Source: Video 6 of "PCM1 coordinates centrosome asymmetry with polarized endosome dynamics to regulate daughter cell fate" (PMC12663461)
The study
The authors film radial glia progenitors (RGPs), the neural stem cells of the embryonic zebrafish forebrain, as they divide in living embryos, and test what Pcm1 (Pericentriolar material 1) does in these divisions.

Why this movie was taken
It is the pcm1 knockout (CRISPR) example in a set with a control morpholino, a pcm1 morpholino and a pcm1 mRNA rescue. It shows a mitotic RGP at about 24 hours post fertilization. Blue: Myr-TdTomato, cell membranes. Green: centrin-GFP, centrosomes. Magenta: internalized Notch ligand Delta D (Dld) in endosomes, labelled with a fluorescent anti-Dld antibody. Single panel after a title card; arrows mark basal (up) and posterior (right). Each frame is a projection of 8 planes, 1 µm apart. The stated scan interval is 30 s, but the printed clock reads 24 min at the end of about 26 distinct frames, so follow the clock. Scale bar 5 µm.

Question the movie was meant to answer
Without Pcm1, how do Dld endosomes move and where are they found as the progenitor divides?

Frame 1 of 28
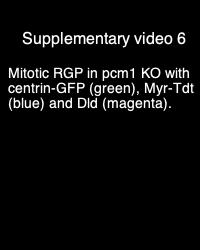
Radial glia progenitors are the forebrain's neural stem cells, stretched from the apical ventricular surface to the basal side. In other work, they round up apically to divide, often along the anterior-posterior axis, and many divisions yield one self-renewing progenitor and one daughter that differentiates. Notch signaling helps make that choice. Delta D, the Notch ligand, is taken up from the cell surface into endosomes, which dynein and cytosolic Par-3 have been found to carry unequally, mostly into the posterior daughter, which keeps high Notch activity and stays a progenitor.

The centrosomes organize the microtubules that form the spindle and probably serve as the endosomes' tracks. Pcm1 scaffolds centriolar satellites, the granules that ferry proteins to and from centrosomes by dynein-dependent traffic, so it could plausibly link endosomes to the motor or to the centrosomal region. The knockout tests this: without Pcm1, do Delta D endosomes still gather around the spindle and favor one daughter, or do they scatter or split evenly? Centrin-GFP will mark the poles, Myr-TdTomato the cell outline and cleavage, and the anti-Dld antibody the internalized ligand.

This opening frame is only the title card, so it shows no cell; the progenitor's mitotic stage and the endosomes' starting positions remain unknown.

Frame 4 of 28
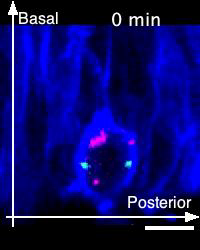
The progenitor has already entered mitosis as the recording starts: it has rounded up close to the ventricular surface while a thin basal process still tethers it to the basal side. Its two centrosomes lie on opposite flanks, anterior and posterior, about 4.5 µm apart, so losing Pcm1 has not prevented them from separating here. They have probably set up a bipolar spindle along the anterior-posterior axis, though with chromosomes and microtubules unlabelled, prometaphase and metaphase cannot be told apart.

Most of the internalized Delta D sits in a large cluster on the basal-anterior side, below the root of the basal process. One smaller spot lies near the basal-posterior cortex and another in the apical-anterior part of the cell. None is concentrated at a centrosome, but this does not by itself point to the missing Pcm1: in the study's control movie, large endosomes also begin near the cortex and away from the poles. What other work leads one to expect in this forebrain is that Delta D endosomes collect at the center of the spindle in anaphase and are shared unequally by telophase (PMC9174586). This anterior bias is only a starting position; their movement must decide.

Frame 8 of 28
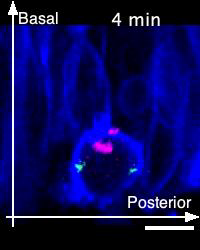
The progenitor is still assembling or holding its spindle, and its main Delta D cluster drifts toward the middle of the cell without being drawn to either pole. The centrosomes move gradually from about 4.5 to 5.5 µm apart along the anterior-posterior axis as the cell body rounds and widens. With no furrow yet, this slow change fits prometaphase or metaphase rather than anaphase.

The cluster compacts, then broadens again, shifting under 1 µm posteriorly and apically. It now lies near the midplane, about 2 µm basal to the pole-to-pole line, so the initial anterior bias has weakened. Weak or opposing motor pulls could cause this, as could passive displacement by the rounding cell. Smaller endosomes come and go: the apical-anterior spot is gone by 1 min, and others appear around the cluster at 2 min. They may be moving, merging or leaving the imaged depth. The latest spot, at the basal cortex beside the process root, could even belong to a neighbor.

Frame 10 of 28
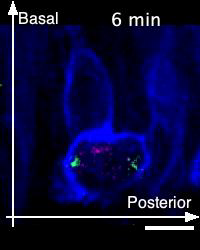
The progenitor has begun to elongate along its anterior-posterior axis, probably entering anaphase. Between 4 and 6 min the centrosomes move from about 5.5 to 6 µm apart, and the cell body widens from roughly 7.5 to 8.7 µm, with the widening already clear at 5 min. The basal cortex flattens abruptly by 6 min, with a slight dip just posterior to the process root that could be the start of a furrow. Without labelled chromosomes, anaphase remains an inference, but the spindle looks able to progress without Pcm1.

Delta D is still a bright cluster near the midplane at 5 min; at 6 min only a dim patch remains in the same basal position, with faint puncta between the poles. This is probably not dispersal: neighboring membranes and the posterior centrosome dim in the same minute, so the imaged slab most likely shifted and missed the large endosomes. Their movement at anaphase onset therefore goes unseen for that minute, and no pull toward either pole is visible before it. The spot at the basal cortex shrinks, then vanishes with the rest, leaving its ownership unresolved.

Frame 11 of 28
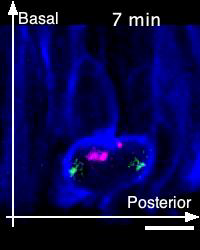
The progenitor keeps elongating along its anterior-posterior axis, as expected if anaphase is underway: the centrosomes are now about 6.5-7 µm apart and the cell body is just over 9 µm long. The basal membrane dips inward just beside the process root, which strengthens the case for an early furrow there, though no matching apical ingression is clear.

The large Delta D cluster is bright again, about 2 µm long, where only a dim patch showed a minute earlier, as expected if it had left the imaged depth rather than dispersed. It lies a little under 1 µm anterior of the midpoint between the poles and just over 1 µm basal to the line joining them, so it is near the middle of the elongating spindle and not at a centrosome. Since 5 min it has shifted about 0.6 µm anteriorly relative to that midpoint and nearly 1 µm apically, while the basal cortex above it flattened and dipped. The apical part could be passive displacement by the incoming cortex; the anterior part could be transport or a shift of cytoplasm, and one step cannot tell. A small spot reappears in the membrane dip, slightly posterior, and could belong to this cell or a neighbor. If cleavage follows the dip, most of this Delta D would enter the anterior daughter.

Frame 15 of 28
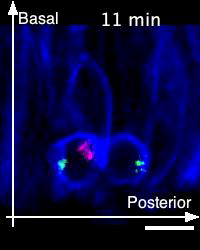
The progenitor is now in cytokinesis, and nearly all of the Delta D visible in the imaged depth is on the anterior side of the cut. The membrane dip deepens steadily from the basal side, confirming it as the cleavage furrow, and by 11 min it reaches about two-thirds of the way toward the apical surface. Contractile actomyosin probably drives it; closure on the apical side is not yet clear. The centrosomes reach about 8 µm apart at the outer flanks of two similarly sized daughters, so spindle elongation and cleavage proceed without Pcm1.

The Delta D cluster shifts about 1 µm anteriorly but stays nearly 3 µm from the anterior centrosome, beside the furrow. About half of that shift is the whole cell sliding anteriorly; the rest could be furrow displacement or transport. A faint spot touches the anterior centrosome at 8-9 min, too weak to separate confidently from the centrosome's own signal. The small basal spot reaches the outer edge of the membrane, then disappears, favoring a neighbor. Staying beside the furrow is not in itself a sign of failed transport, since endosomes line the furrow in the study's control movie too. What differs is the side: most are posterior there and anterior here. One cell cannot distinguish reversal from randomization.

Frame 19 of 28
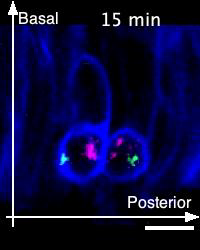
The two daughters are completing their separation, and Delta D now shows in both, though still mostly in the anterior one. Membrane lines the whole boundary between them from about 13 min, extending to the apical side that was still unclear at 11 min, although abscission itself cannot be judged. The centrosomes move from about 8 to 7 µm apart, mostly because the posterior one leaves its outer cortex, as expected once the spindle is disassembling and the daughters relax.

The anterior daughter keeps the large Delta D cluster beside the new boundary, still nearly 3 µm from its centrosome. The posterior daughter, empty at 11 min, shows faint puncta at 13 min, small endosomes by 14 min and two distinct ones at 15 min, which then carry about a fifth to a quarter of the signal seen in the pair. Inherited endosomes probably fused or entered the imaged depth; uptake of labelled ligand from the surface is another possibility. Their shifting positions, briefly near the posterior centrosome at 14 min, show no sustained gathering. The anterior bias persists, but weaker.

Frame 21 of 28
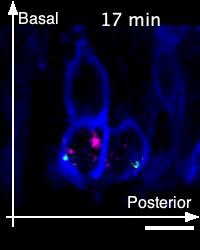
The daughters are settling against each other as cytokinesis ends, and the posterior daughter reveals its largest share of Delta D so far. The membrane between them is now straight and continuous, the centrosomes hold at about 7 µm apart, so pole separation has finished, and both daughters are already lengthening slightly.

At 16 min the posterior daughter's basal endosome is bright against its membrane and a second one lies apically beside the boundary; together they make up over a third of the signal in the pair. At 17 min both are gone, leaving faint puncta. Neighboring outlines and both centrosomes dim in the same minute, so a shift in imaged depth is likelier than degradation or a real return to a strong anterior bias. The 16 min view is the better guide to the split: unequal and anterior, but not one-sided.

In the anterior daughter, the large cluster moves about 1 µm basally along the new boundary and looks smaller at 17 min, now about 3.5 µm from its centrosome; the shrinkage may come from the same shift. A small endosome appears within 1 µm of that centrosome at 17 min. It may have split from the cluster and been carried there, which would mean some transport survives without Pcm1, but no path is visible.

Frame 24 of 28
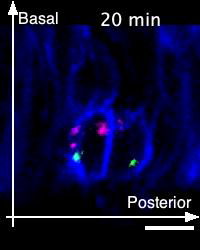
The daughters are becoming narrower and taller, probably starting to regain the radial shape of interphase, while their Delta D endosomes remain mostly away from the centrosomes. The anterior daughter lengthens basally from about 6 to 7 µm, and the centrosomes come to within about 6 µm of each other, consistent with relaxation after division.

The large cluster stays in the basal part of the anterior daughter, against the new boundary and nearly 4 µm from its centrosome. The endosome near that centrosome at 17 min is gone at 18 min, weakening the case for sustained transport there. At 19 min a row of spots appears along the anterior flank, and two persist at 20 min, the nearest about 1 µm from the centrosome. They overlap the membrane, so they could be cortical endosomes or belong to a neighbor.

The posterior daughter shows two basal endosomes near the boundary at 19 min, but only a faint signal at 20 min. Some Delta D was therefore probably inherited there, though the anterior bias remains.

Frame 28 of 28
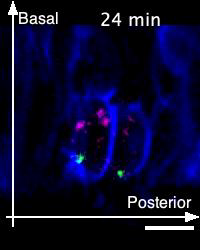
The daughters are returning toward interphase shape, with most visible Delta D still in the anterior one. That daughter lengthens basally from about 7 to 8 µm. The posterior centrosome moves about 1 µm apically and slightly more toward the shared boundary, bringing the pair to about 4.5 µm apart. It is probably returning to the apical surface, where interphase progenitors usually keep it, so centrosome repositioning does not appear to require Pcm1 here.

The large cluster advances about 1 µm basally with the growing cell and resolves into two endosomes by 24 min, nearly 5 µm from the anterior centrosome. A basal flank endosome persists throughout and steps basally together with the cluster at 21 min, which suggests that it belongs to this daughter, though the membrane there is too faint to prove it. Small endosomes lie within 1 µm of the anterior centrosome at 21 and 22 min but not at 23 min, so a minor fraction visits it without accumulating. The posterior daughter keeps showing weaker, shifting puncta, at most about a fifth of the signal.

Without Pcm1, this division thus ends with Delta D mostly anterior, opposite to the usual posterior bias. Distance from the centrosomes is not the abnormal part, because most endosomes in the study's control movie also stay by the new boundary rather than at the poles. The result fits a loss of directional sorting, but only many divisions could separate reversal from randomization.

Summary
Radial glia progenitors round up at the ventricular surface to divide. In other work, dynein and cytosolic Par-3 carry Delta D endosomes from the middle of the spindle unequally into the daughter with high Notch activity (PMC9174586), usually the posterior one. In this pcm1 knockout, the progenitor was already in mitosis at 0 min, with centrosomes on its anterior and posterior flanks. The main Delta D cluster lay basally and drifted toward the midplane by 4 min. The cell elongated from about 5 min, probably in anaphase, and a furrow cut in from the basal side while the centrosomes separated to about 8 µm by 11 min. The cluster was then in the anterior daughter, beside the furrow. By about 13 min membrane lined the whole boundary, and small endosomes appeared in the posterior daughter, reaching over a third of the visible signal at 16 min. From 18 to 24 min the daughters narrowed and grew basally, the cluster moved basally and resolved into two endosomes, and the posterior centrosome moved apically. Division therefore proceeded without Pcm1, while Delta D stayed mostly anterior.

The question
The movie answers partly. Without Pcm1, the main Delta D cluster moves in short steps: basal and near midplane at 4 min (frame 8), anterior beside the furrow at 11 min (frame 15), and basal, nearly 5 µm from its centrosome, at 24 min (frame 28). Small endosomes come within about 1 µm of the anterior centrosome at 17 min (frame 21) and 21-22 min (frames 25-26), without accumulating. The posterior share varies from almost none to over a third (frame 20), partly because the imaged depth shifts, notably at 6 and 17 min. Inheritance is unequal and mostly anterior. In the study's control movie the posterior daughter holds most of the signal, about 70-90%; in its pcm1 morpholino movie the daughters share it nearly evenly. Endosomes keep away from the poles and beside the new boundary in the control as well, so the difference lies in which side receives them, not in failure to reach a centrosome. This fits lost directional sorting. One cell, sampled each minute, cannot separate reversal from randomization or prove that Pcm1 loss is the cause.

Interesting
The posterior centrosome reaches the apical side by 24 min, while the anterior one remains on its flank (frame 28). Sister centrosomes may return at different times, perhaps because of centriole age or cilium regrowth. Timing varies in the companion movies: neither has moved apically by 20 min in the control, and both are apical by then in the rescue. The difference is clear here, its cause a guess. Labelling the older centriole and cilia in controls and knockouts would test it.

The main cluster stays beside the furrow and new boundary from 11 to 24 min. Control endosomes do the same on the posterior side, so Pcm1 is probably not needed for this position. In zebrafish spinal cord precursors, the plus-end kinesin KIF16Ba directs related Sara endosomes on the central spindle, and its microtubule asymmetry biases their inheritance (PMC11006876). Pcm1 might act on that bias, or cortical tethering or crowding could hold the cluster. Confidence is moderate for the position, low for mechanism. Faster imaging with labelled microtubules and kinesin inhibition could distinguish these.

The furrow enters basally beside the process root, and apical closure comes later. Basal-first cleavage is known in other neuroepithelia, but its position could influence which daughter inherits the process. I am fairly sure of the direction; process inheritance is unresolved. Sparse membrane labelling with deeper stacks and later fate tracking would test it.

